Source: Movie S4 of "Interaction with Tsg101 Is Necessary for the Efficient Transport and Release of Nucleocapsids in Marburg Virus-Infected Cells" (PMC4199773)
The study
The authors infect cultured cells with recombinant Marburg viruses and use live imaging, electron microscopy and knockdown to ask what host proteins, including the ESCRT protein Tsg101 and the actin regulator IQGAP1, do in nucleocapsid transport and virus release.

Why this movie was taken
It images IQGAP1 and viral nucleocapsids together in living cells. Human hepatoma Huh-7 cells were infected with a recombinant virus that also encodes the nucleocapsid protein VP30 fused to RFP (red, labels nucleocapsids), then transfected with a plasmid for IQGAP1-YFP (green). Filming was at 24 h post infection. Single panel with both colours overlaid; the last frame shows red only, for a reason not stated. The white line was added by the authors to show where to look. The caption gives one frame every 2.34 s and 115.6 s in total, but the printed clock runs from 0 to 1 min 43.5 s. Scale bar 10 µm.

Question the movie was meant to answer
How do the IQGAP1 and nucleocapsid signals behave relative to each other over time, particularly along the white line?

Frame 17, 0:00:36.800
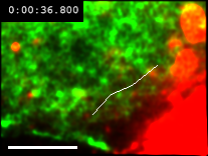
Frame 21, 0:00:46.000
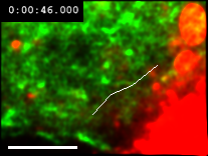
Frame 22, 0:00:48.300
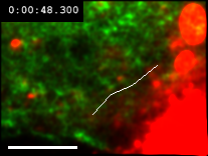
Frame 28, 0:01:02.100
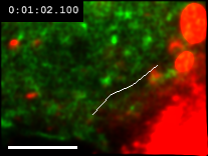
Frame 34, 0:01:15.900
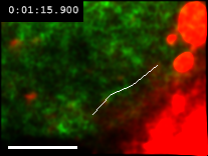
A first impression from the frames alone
The long nucleocapsid run can be traced back to the inclusion: the IQGAP1 patch travels outward at about the later run speed. Seen: IQGAP1 overlaps the lower part of the inclusion at 52.9 s, sits on its edge at 55.2 s, is just outside at 57.5 s, and reaches the path's start by 62-64 s. By then a VP30 spot is at its front. From the patch at 57.5 s to the front at 64.4 s is roughly 3.5-4 µm in 6.9 s, about 0.5 µm/s, similar to the nucleocapsid's later speed on the path. Inference: the patch is not a static launch signal. It may already be the rear-associated IQGAP1 of a nucleocapsid leaving the inclusion surface, with its VP30 hidden by the bright inclusion. That would place recruitment at or on the inclusion instead of in open cytoplasm. Alternatively, IQGAP1 moved first and met a waiting particle. At 57.5 s no separate VP30 spot is evident ahead of the patch.

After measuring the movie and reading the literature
Virus core trails IQGAP1 from the inclusion edge
In the one event available, a moving Marburg virus core can be followed back to the edge of the viral inclusion in the image, with the actin regulator IQGAP1 just behind it from there on; whether the core really came out of the inclusion, and which of the two arrived first, could not be tested.

The authors drew a white line along the path of a Marburg virus nucleocapsid with IQGAP1 behind it. The question here was whether that run can be followed back past the line to the inclusion, with IQGAP1 already present. There is one such event, in one cell, in one movie. Whether the particle truly left the inclusion, which signal came first, whether the tail is actin, and whether IQGAP1 matters for leaving cannot be tested with these files.

What is seen: an IQGAP1 front advances from the inclusion edge into the run at about 0.5 µm/s in frames 24-31. A detector for moving fronts, applied to frames 24-29 only, gave a contrast that 0 of 250 searches elsewhere in the movie reached. VP30 maxima in frames 26-28 lie in the gap, 0.4-0.9 µm behind the position expected from the later run, and a red bulge sits on the inclusion edge in frame 25. So the first reader's statement that no VP30 lay ahead of the patch at 57.5 s is wrong. The patch is also not simply travelling: its bright bulk stays within about a micrometre of the exit and is gone by frame 30 while a thin front moves on. That resembles a comet tail (inference).

What speaks against: an IQGAP1 spot is already at the exit in frame 23, before the expected departure; similar red spots appear in the gap at other times; the inclusion bulges at other times; green at the exact predicted times is no better than at other launch times and fits only one to two frames later. The inclusion is saturated, and passage over or under it is possible. The burst at the exit is not unique, because the end of the run brightens again.

Timing is unsafe. Three gain steps appear in green one frame before red, and the last frame lacks green, so displayed green is probably up to 2.3 s later than red; a correlation test did not settle this. The tail would then lag by about 2 µm instead of 0.5-1 µm.

The source paper reports the comet tail and IQGAP1 in inclusions, and its model draws IQGAP1 on a nucleocapsid at the inclusion edge, but does not describe this launch. A 2026 paper repeats rear IQGAP contrails and finds actin tails without IQGAPs. The other three movies have no IQGAP1 (captions). I judge this a new case of a known kind, resting on a single event.

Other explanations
(1) IQGAP1 gathers at the exit site first and the particle, or the waiting spot, then sets off: 20%. For: IQGAP1 spot at (174,74) in frame 23, ahead of the expected particle (DoG/median 1.82); near-stationary VP30 spot in frames 17-32. Against: that VP30 spot is still there in frames 29-32 after the runner has gone; VP30 maxima lie in the gap in frames 26-28. Exchange between spots is not excluded.
(2) Separate static patches switching on in turn: 8%. For: bulk nearly stationary in frames 26-29, flickering spots in frames 20-23. Against: the front advances in every frame 24-31 and no null search matches it.
(3) Particle passes over or under the inclusion in projection: 25%. Not testable here. A green spot lies over the inclusion at (186-188,65) in frames 23-24, but it is still there in frames 25-26, so it is not the moving front.
(4) Channel timing or bleed-through makes the patch: under 5%. Timing changes the lag, not the presence; the patch is brightest outside the saturated red.

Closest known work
NEAREST: PMC4199773 (opened), same movie. Same: IQGAP1 comet tail on the run, IQGAP1 in inclusions, and a model drawing with IQGAP1 on a nucleocapsid at the inclusion edge. Left as new: one measured trace of that tail back to the inclusion edge, the bulk left behind at the exit, and the probable channel offset.
PMC12886712 (opened by passages), 2026: 66% +- 29% of inclusions IQGAP1-positive, live contrails of IQGAP1/2/3 at the rear, actin tails form without IQGAPs. Differs: no departure described in the passages read; it also weighs against IQGAP1 being needed for the actin tail.
PMC9333320 (opened by passages), review: actin tails form 'outside the IBs' at one end. Compatible with a start at the edge.
PMC7407605 (opened by passages), Ebola: pulsatile rear actin tails; start of polarity unknown.
PMC6923871 (opened by passages): cites 411 +- 87 nm/s in cytoplasm.
PMC3761630 (Schudt 2013): could not be opened, so a departure described there is not excluded.

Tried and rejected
Lagged red-green difference correlation: weak peaks at lag 0 and +1 (0.04, 0.074); negative at -1 (-0.05), where a pure one-frame green shift of co-moving signals would peak. A trailing tail also gives this, so it does not settle the offset and does not support it either. Gain steps fit a one-frame shift or red-then-green exposure; both make displayed green later. S2 and S3 show no such steps.
Launch-frame score: the exact prediction failed (0.29 at frame 25, not above other times); replaced as main test by the moving-front null.
Earlier wording dropped: 'several times the level along later parts of the run' as special to exit (run end is bright again) and the red bulge as unique.
The round body leaving the inclusion in frames 17-19 was not counted as a second departure: it is larger and was not tracked as a run.

